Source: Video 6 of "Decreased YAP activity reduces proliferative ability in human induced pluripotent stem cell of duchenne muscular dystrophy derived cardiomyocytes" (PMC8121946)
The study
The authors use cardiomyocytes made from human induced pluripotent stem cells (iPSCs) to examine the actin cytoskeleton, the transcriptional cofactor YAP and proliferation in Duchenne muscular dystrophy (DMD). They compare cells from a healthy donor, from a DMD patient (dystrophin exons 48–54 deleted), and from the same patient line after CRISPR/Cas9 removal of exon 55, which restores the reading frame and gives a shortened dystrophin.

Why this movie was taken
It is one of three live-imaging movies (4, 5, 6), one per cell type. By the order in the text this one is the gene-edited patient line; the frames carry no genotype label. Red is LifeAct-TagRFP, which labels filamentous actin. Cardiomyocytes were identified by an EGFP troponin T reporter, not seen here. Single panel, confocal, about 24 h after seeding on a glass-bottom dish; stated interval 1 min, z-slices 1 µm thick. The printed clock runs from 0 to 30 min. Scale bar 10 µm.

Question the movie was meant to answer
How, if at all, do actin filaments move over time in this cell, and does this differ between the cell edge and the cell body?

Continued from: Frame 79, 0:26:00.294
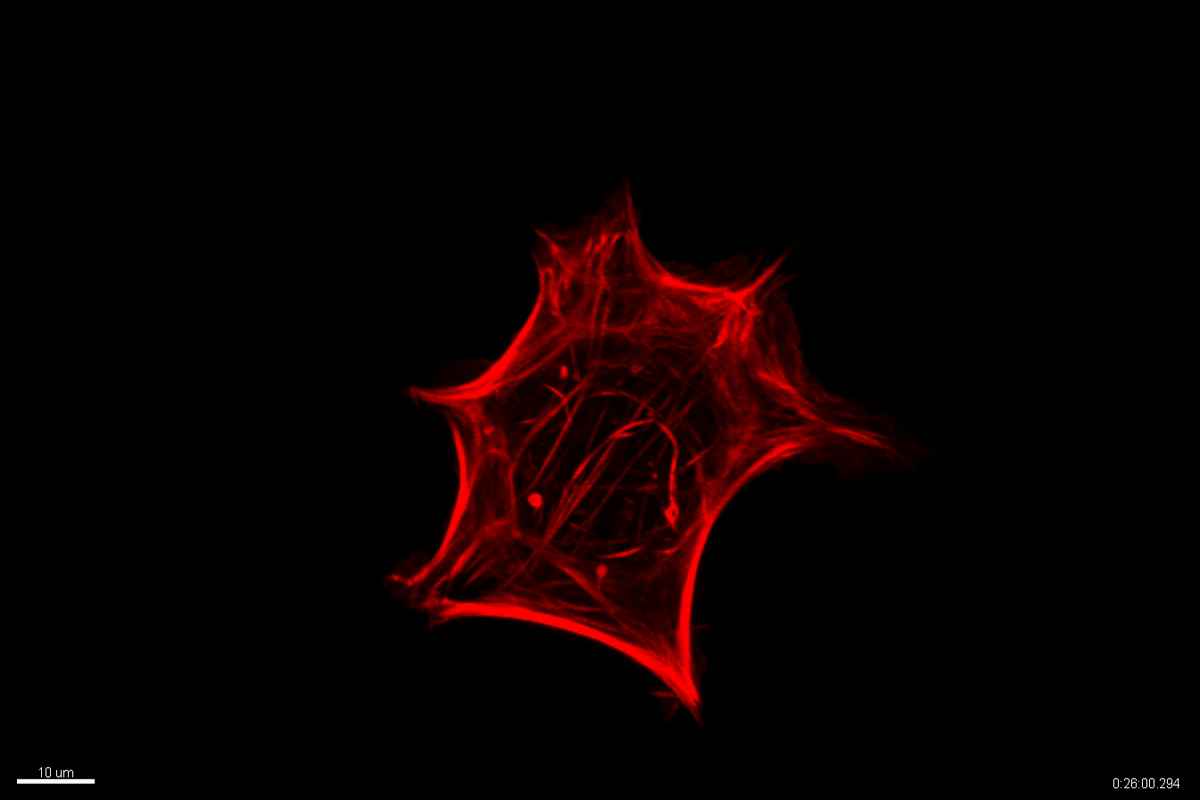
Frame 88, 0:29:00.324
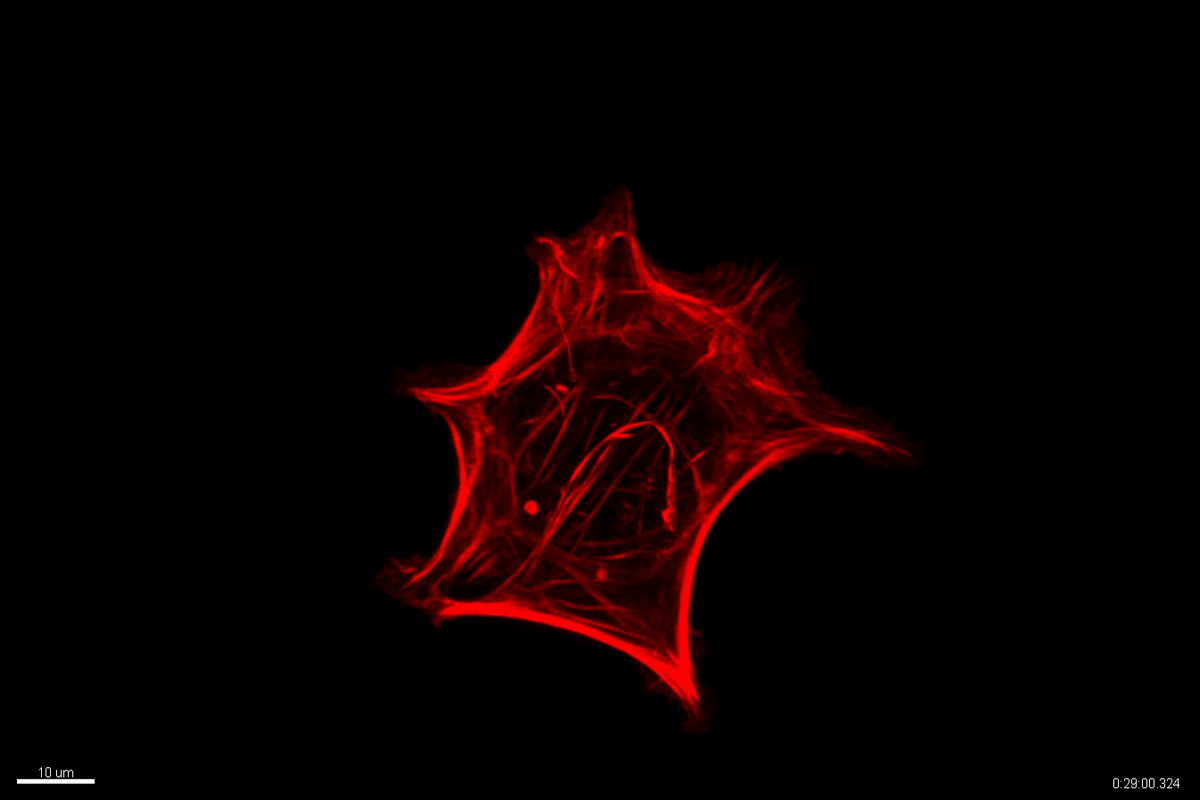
The cell is turning its collapsed upper-right corner from a single tensed tip into a broad, active edge. Between 27 and 29 minutes the dense actin junction breaks up, the adjoining arc thins and sags a further 1.5 µm inward, and a fan of spikes and faint veils fills the margin outside. Loss of anchorage has probably lowered local tension, letting protrusion, likely branched and bundled actin, take over, although focus may add to the apparent loss of actin there. Bundles behind this new edge still move inward at nearly 0.6 µm/min, so protrusion and inward flow run together. Faint fringes also extend by 1–2 µm at the left and lower-left corners while the top tip shortens by about 1 µm; the other arcs hold.

In the body, the round spot by the hooked fibre reverses, moving back about 2 µm by 28 minutes, so bidirectional transport or tethered drift fits better than one-way transport. The bent bundle's lower-left extension returns as the hooked shaft dims, again suggesting focus drift. Its crest keeps creeping toward the lower left by about 0.4 µm, so the core still moves, but several times more slowly than the actin behind the failing corner.

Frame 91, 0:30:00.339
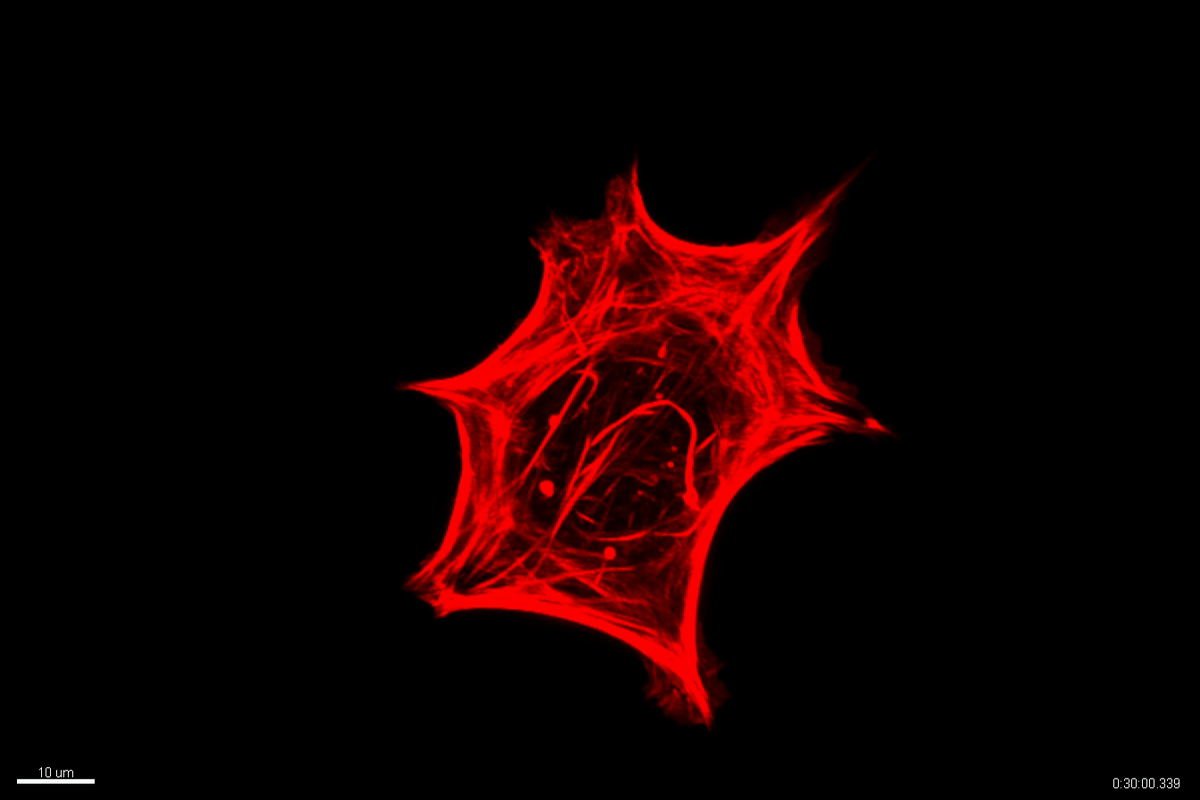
The cell did not make this last change: the frame is the 0-minute image shown again, despite its clock. The tips, spots, fibres and LifeAct brightness all match that image in place and intensity, and regrowth could not restore all of them in one minute. Observation therefore ends at 29 minutes, and the sudden brightening is the lost signal returning with the old image; the fall to a little over half over the movie is probably mainly photobleaching.

The repeat does allow start and end to be compared directly. By 29 minutes the upper-right tip has withdrawn by about 15 µm and the arc beside it has sunk inward by nearly 7 µm. Fibres between the top corner and the hooked fibre have slid about 4–5 µm toward the lower left, and the bent bundle and two round spots about 3 µm, while the lower arc has moved only about 1.3 µm the same way. This gradient means that the inner actin network has flowed away from the upper and right margins, with at most part of the motion due to whole-cell or stage drift. In other iPSC cardiomyocytes, arc-like stress fibres likewise flow back from the edge (PMC6307863). One cell cannot tie this behaviour to restored dystrophin.

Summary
This cardiomyocyte probably balances contractile pull against adhesion at a few corners: thick LifeAct-labelled arcs span concave edges, while finer actin remodels around them. Throughout, thin veils and spikes extend and withdraw at different corners, fitting local ruffling. The upper-right tip first advances slightly, then withdraws from about 12–14 minutes. It loses roughly 7 µm between 22 and 26 minutes, and the arc beside it, creeping inward from early on, sinks nearly 7 µm by 29 minutes. An irregular, protrusive margin replaces the tip. Failing anchorage under tension is the likely cause.

Beneath this, the actin network flows slowly and steadily from the upper and right margins toward the lower left. The flow is present in the first minutes, so the collapse did not start it, but it speeds up behind the failing corner. Several fibres come and go together, probably through focus.

The 30-minute frame is the 0-minute image repeated; observations end at 29 minutes.

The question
The movie shows that actin moves in both regions, and that speed depends on side as well as on edge or body. Fibres behind the upper and right margins move inward at about 0.15–0.4 µm/min, rising to about 0.6 µm/min behind the collapsing corner after 22 minutes. The bent bundle and its neighbours in the body follow at about 0.1–0.2 µm/min, adding up to roughly 3 µm. The lower arc and lower-left corner move only about 1 µm in all, so the flow is one-sided and fades across the cell. The fastest changes are at the rim, where veils form and withdraw within minutes (0, 6 and 18 minutes) and one tip retracts by about 15 µm (0 versus 29 minutes). Whole-cell or stage drift could account for up to about 0.05 µm/min; focus changes and LifeAct dimming, to a little over half, limit measurement of turnover. One cell cannot show an effect of restored dystrophin.

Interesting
1. The collapsing corner becomes protrusive. Losing tension may release local actin assembly; the sequence is clear, the cause uncertain. Imaging paxillin, myosin and an Arp2/3 marker, with laser cutting of an arc and traction-force measurement, would test whether adhesion fails first.

2. The inward flow is one-sided and carries the bent bundle without straightening it. In other iPSC cardiomyocytes, arc-like muscle stress fibres flow back from the edge and become sarcomeres over hours (PMC6307863); this may be the same process, but no sarcomere assembly is visible here. I am confident of the graded displacement, less sure of its driver. Fixed beads and full z-stacks would remove drift and depth changes, a nuclear label would show whether the bundle drapes the nucleus, and myosin or formin inhibition would test what powers the flow.

3. The actin-rich spots behave differently: two ride with the flow, while the one beside the hooked fibre appears to move against it toward the top corner, then partly reverses. It may be a transported or tethered vesicle, or a LifeAct aggregate. My confidence is low, since spots could swap focus. Membrane markers, a second actin probe, faster z-stacks and microtubule depolymerisation would help.

